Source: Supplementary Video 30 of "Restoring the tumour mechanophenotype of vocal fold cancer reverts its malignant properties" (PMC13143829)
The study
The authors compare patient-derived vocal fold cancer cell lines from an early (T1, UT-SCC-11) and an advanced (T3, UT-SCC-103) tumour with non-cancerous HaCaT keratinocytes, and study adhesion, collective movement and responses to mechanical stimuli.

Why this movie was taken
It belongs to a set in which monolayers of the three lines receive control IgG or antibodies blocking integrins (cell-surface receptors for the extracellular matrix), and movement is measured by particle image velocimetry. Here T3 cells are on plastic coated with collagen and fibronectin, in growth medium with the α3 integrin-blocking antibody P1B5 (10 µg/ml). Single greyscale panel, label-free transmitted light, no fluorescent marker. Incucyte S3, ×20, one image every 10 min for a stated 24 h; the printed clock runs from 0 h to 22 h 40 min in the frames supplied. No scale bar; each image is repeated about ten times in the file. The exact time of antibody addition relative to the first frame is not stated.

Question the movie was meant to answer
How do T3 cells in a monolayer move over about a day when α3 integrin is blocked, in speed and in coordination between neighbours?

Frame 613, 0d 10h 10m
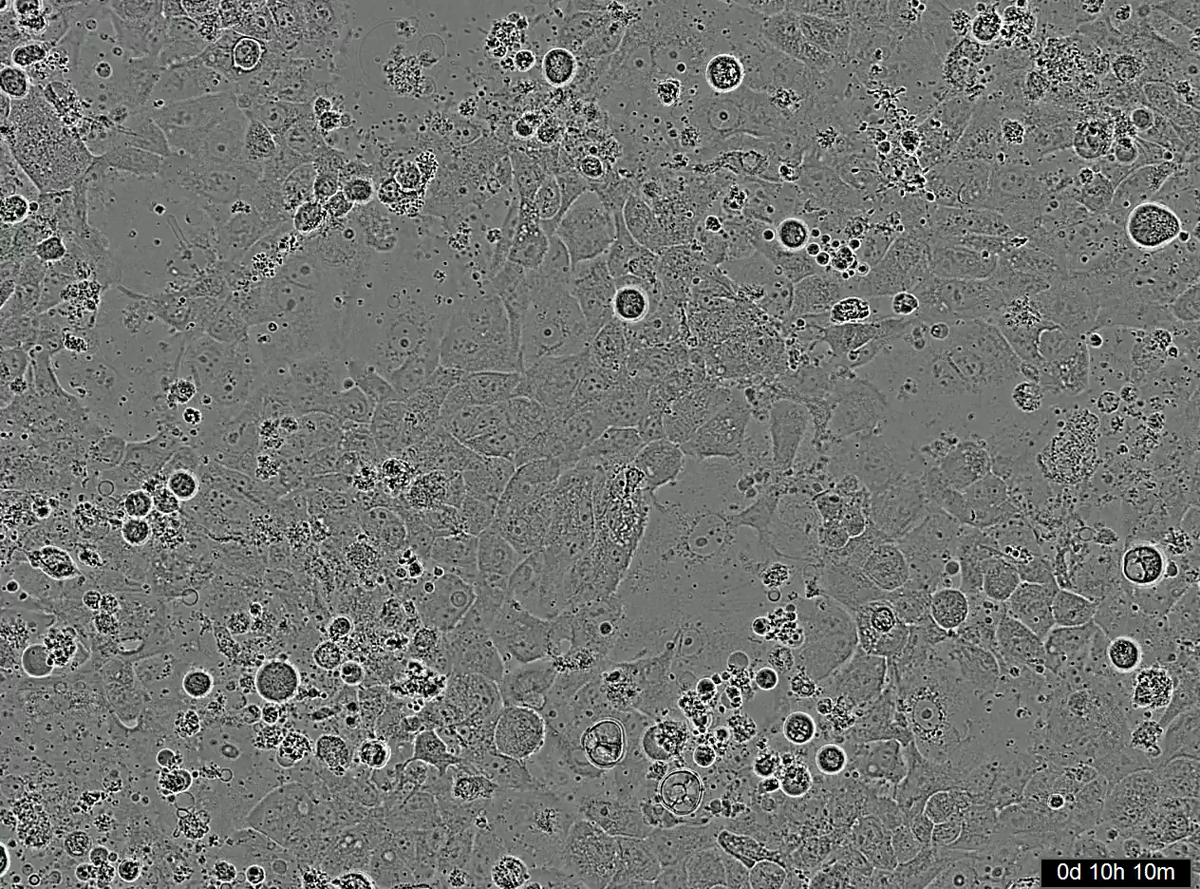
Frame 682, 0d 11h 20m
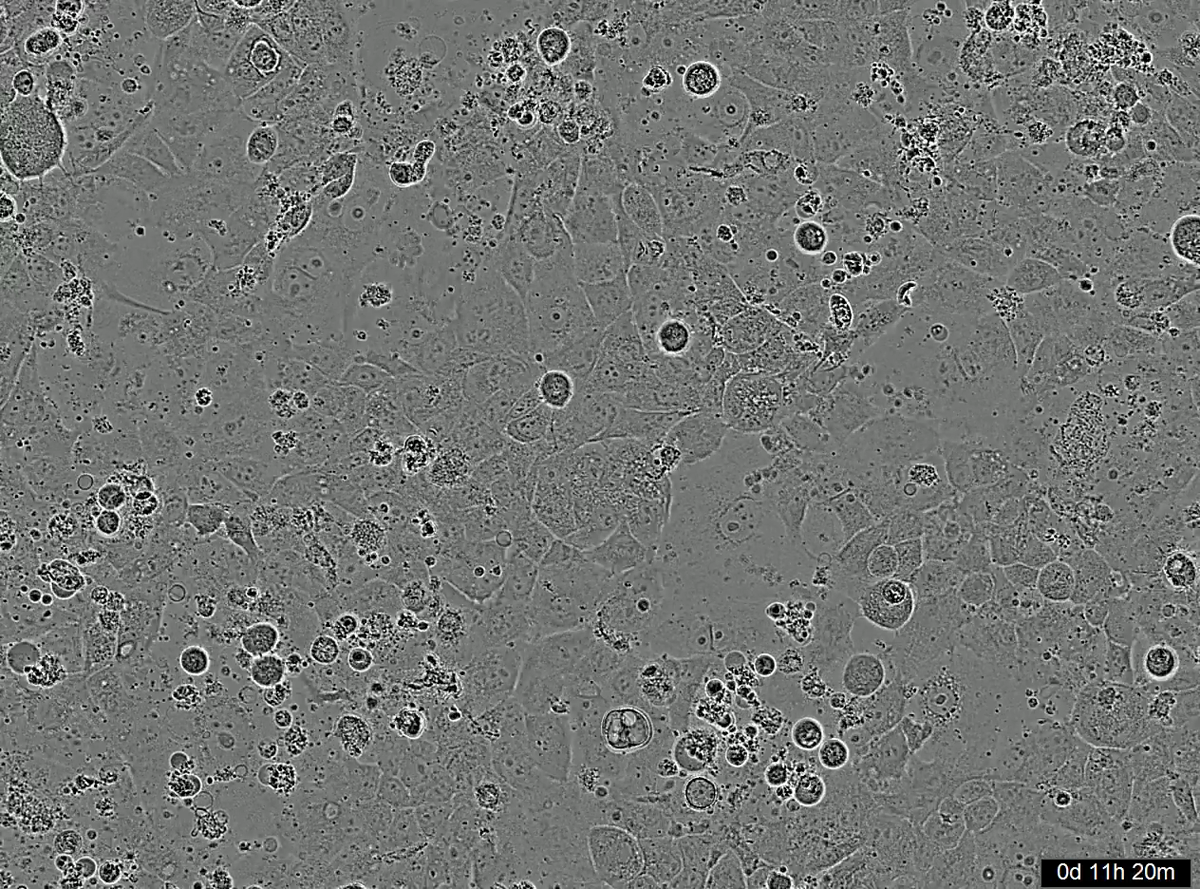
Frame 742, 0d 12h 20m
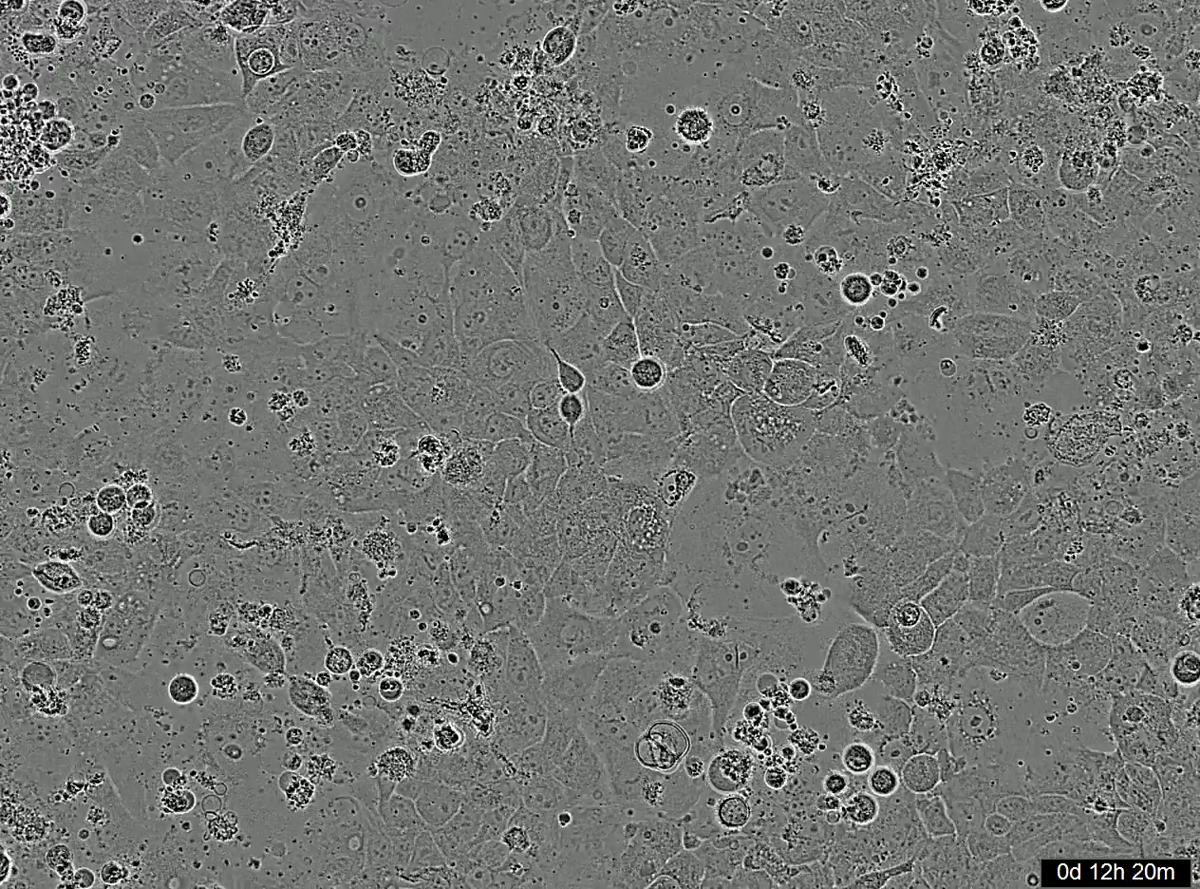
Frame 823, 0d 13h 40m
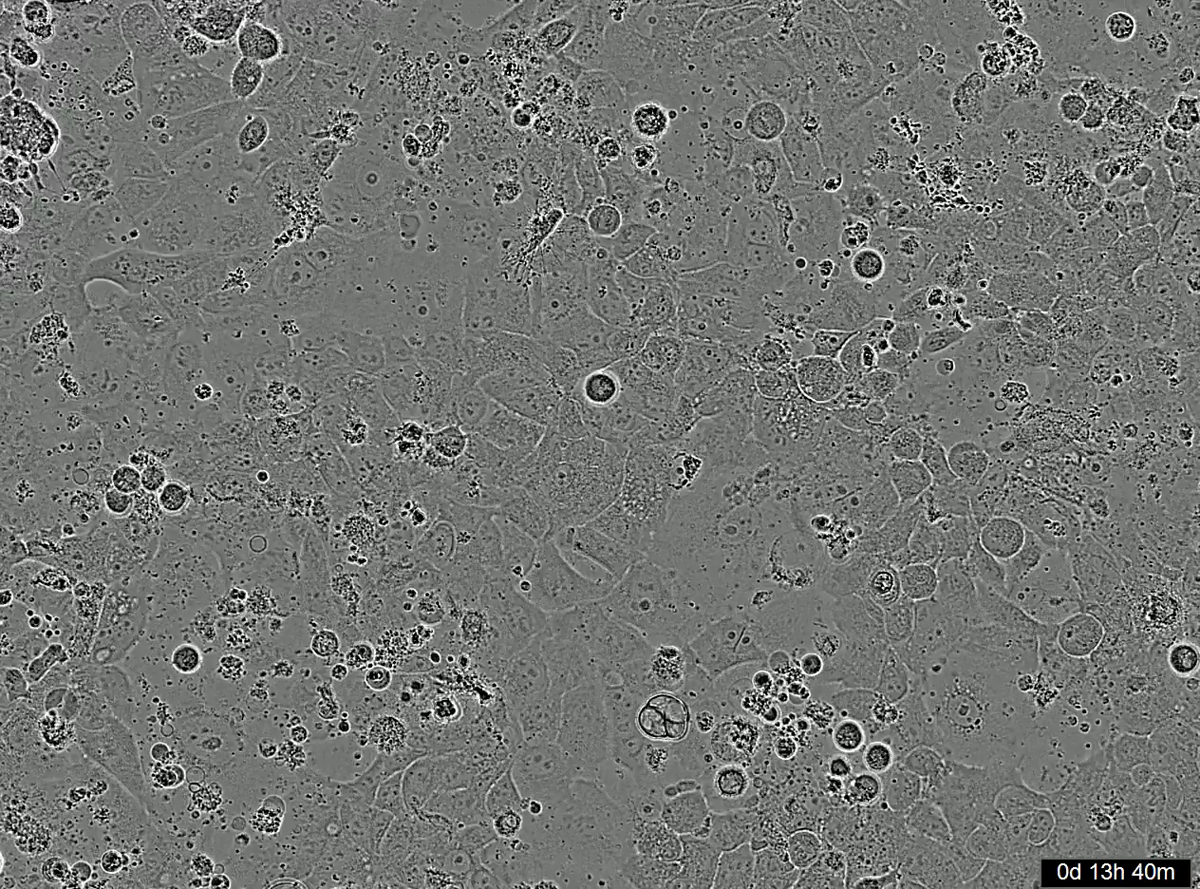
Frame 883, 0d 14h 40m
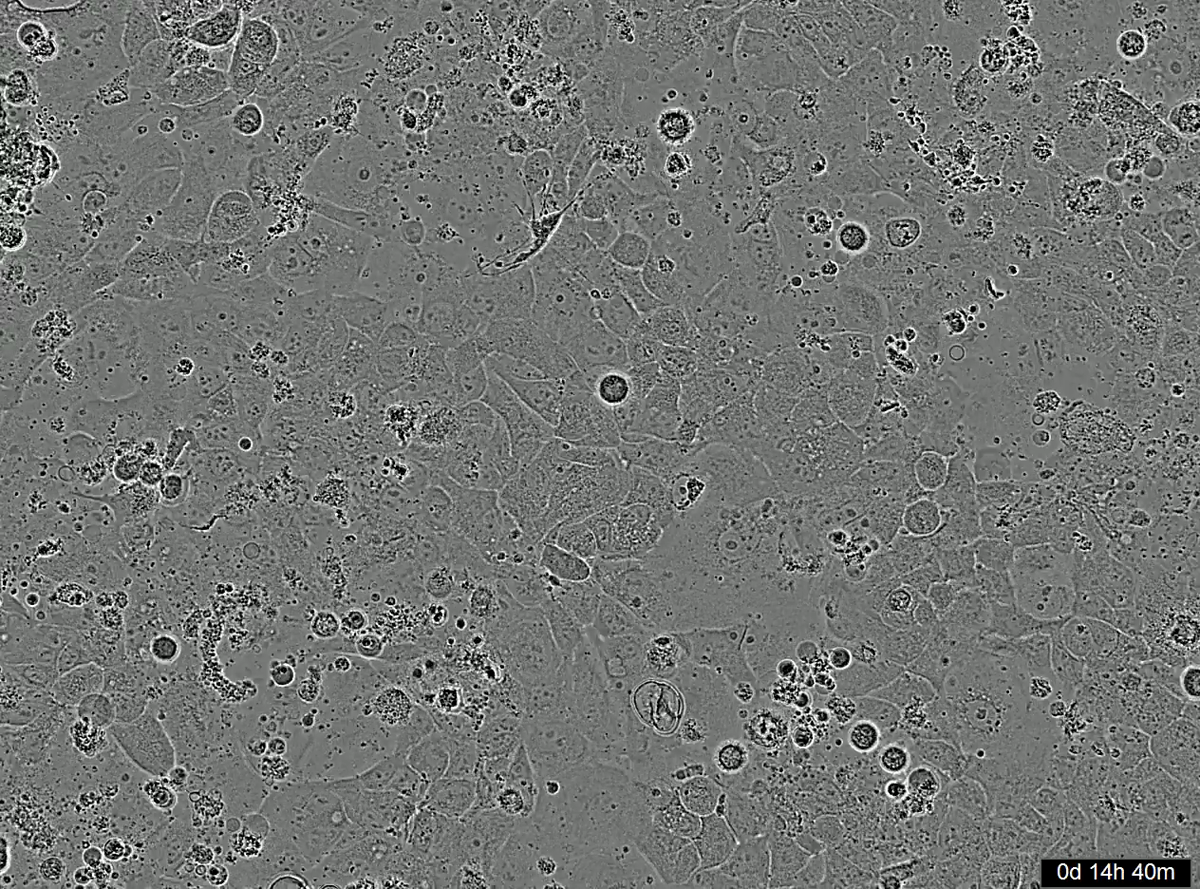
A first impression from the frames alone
Adjoining cells contract as groups in patches that change place over hours. Seen: several touching cells become thick, rounded and sharply outlined together on the right at about 10h 10 min–11h and again at 13h 30–13h 40 min, then in the centre at 16h 50–17h 40 min. Compact polygonal cells stand out near the lower-central edge at about 20h. The right-hand and central groups largely flatten again within about one to two hours. Known from other epithelia: ERK or calcium activity can pass between neighbours and drive contraction or pulling. Inference: contractility may be locally synchronised even though long-range flow is poor, a kind of coordination that velocity correlation alone would miss.

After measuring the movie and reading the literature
Rounded cell patches: dividing and non-dividing neighbours mixed
In a sheet of advanced throat-cancer cells, small groups of touching cells round up together for an hour or two, but by eye roughly eight of about 21 of these cells were dividing and the rest were uncertain or simply became compact, so the movie does not show that the neighbours contract in a coordinated way.

Tests that the claim needs and that are missing: per-cell clustering of rounding or division against chance, cell-area segmentation, lineage tracing, and any readout of ERK, calcium or myosin. The cause is therefore untested.

The reader reported that adjoining T3 cells contract as groups in patches that change place. Groups of touching, thick, brightly outlined cells are present at 4 of 4 named places. An outline detector ranks them first, second, third and seventh in the movie. Neighbouring tiles brighten together more than after random time shifts at 75-95 px (z=7.9), but the correlation is only 0.006 by 100-130 px. On average over 32 outline peaks the sheet converges half an hour before and re-expands after.

Following the cells shows a mixture. On the right at 13h30, 4 of 5 rounded cells clearly divide. At 10-11h, one clearly and two probably divide of about six. In the centre, a giant cell probably divides abnormally, one of three. At the lower edge none of about seven clearly divides, with one or two possible. In total 5 clear and 3 probable divisions among about 21 cells, counted by eye. Divisions thus explain the 13h30 patch, part of two others, and little of the lower-edge one. The reader's own refutation, separate mitoses, is met for one patch and not for all.

The non-dividing cells may contract actively or be crowded by neighbours. The lower-edge group seems to compact from one side, but its convergence is mild (-0.14/h) and lagged correlations show no travelling signal. A single patch cannot settle this.

Grouped rounding also appears in T3 with control IgG and anti-alpha6, where divisions sit among compact cells, so alpha3 block is not needed. In IgG the clustering (z=2.8) and the convergence are weak. T1 with IgG and non-cancerous cells with anti-alpha3 gave no excess, but the detector is poorly suited to the latter.

The source figures for this experiment, Fig. 3 and Extended Data Fig. 4, plot velocity and alignment, not shape or division. The nearest paper opened, PMC7018508, reports related cycle lengths among lineage relatives but no spatial difference.

Conclusion: real patches, of mixed and largely ordinary origin. Coordinated contractility is neither shown nor excluded for one group.

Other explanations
1. ERK/calcium-linked group contraction. For: about seven lower-edge cells become compact seemingly from lower right to upper left (by eye), 0 clear divisions, mild convergence. Against: lagged neighbour correlation falls from 0.0137 at 0 to 0.0067 and 0.0006 at 30 and 60 min, no travelling signal; the other three patches contain divisions. Cause untested. About 20% for the lower edge, under 10% for all four.
2. Passive crowding by neighbours moving in. For: convergence precedes brightening. Against: gaps and taut strands beside the central cells suggest drawing-in. About 45% for the lower edge.
3. Focus or tilt. Sharpness drifts slowly and adjacent cells do not change; under 5% for the named patches, but corner peaks in the other T3 movies may be partly this.
4. Death or extrusion: most cells remain in the sheet; under 5%. 
5. Chance overlap of separate events: not excluded; the late-movie rise in outlines in all three T3 wells raises coincidences.

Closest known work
PMC7018508 (opened, passages): neuroblastoma and stem-cell lineages show cycle lengths correlated among sisters, cousins and second cousins. Same: relatives tend to divide with related timing. Different: no group rounding or contraction, and that study finds no significant spatial differences in cycle length, which does not support location-driven synchrony.
Seen only as search listings, not opened: PMC6299096 (colon cancer lineage correlations, not from proximity), PMC11308913 (collective ERK waves after apoptosis in MCF10A), PMC13244296 (MDCK MLCK dynamics with asynchronous calcium).
Source PMC13143829 (opened in passages). Left as new: only the description of mixed rounding patches in T3 sheets, and the weak lead of one mostly non-dividing group.

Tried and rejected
My earlier wording, that most striking cells were dividing, was withdrawn after counting: about 8 of 21. Evidence against the patch reading: correlation near zero past 100 px; negative at 230-330 px; in IgG the 75-95 px excess is only z=2.8; in IgG the pre-peak convergence is weak (-0.043/h at -60 min, about 1.3 SD from null; +0.006 at -30 min), although re-expansion is +0.072/h at +60 min (about 2.9 SD). Evidence against a wave: no lag peak in the main movie; a small positive-lag bump in T1 (0.0069 at 60 min) is unexplained.
Ring-template detection dropped: missed ellipses and caught debris. Stack load failed. PIV of the anti-alpha6 movie not completed. Distances are in pixels; about 0.73 um per pixel is inferred.

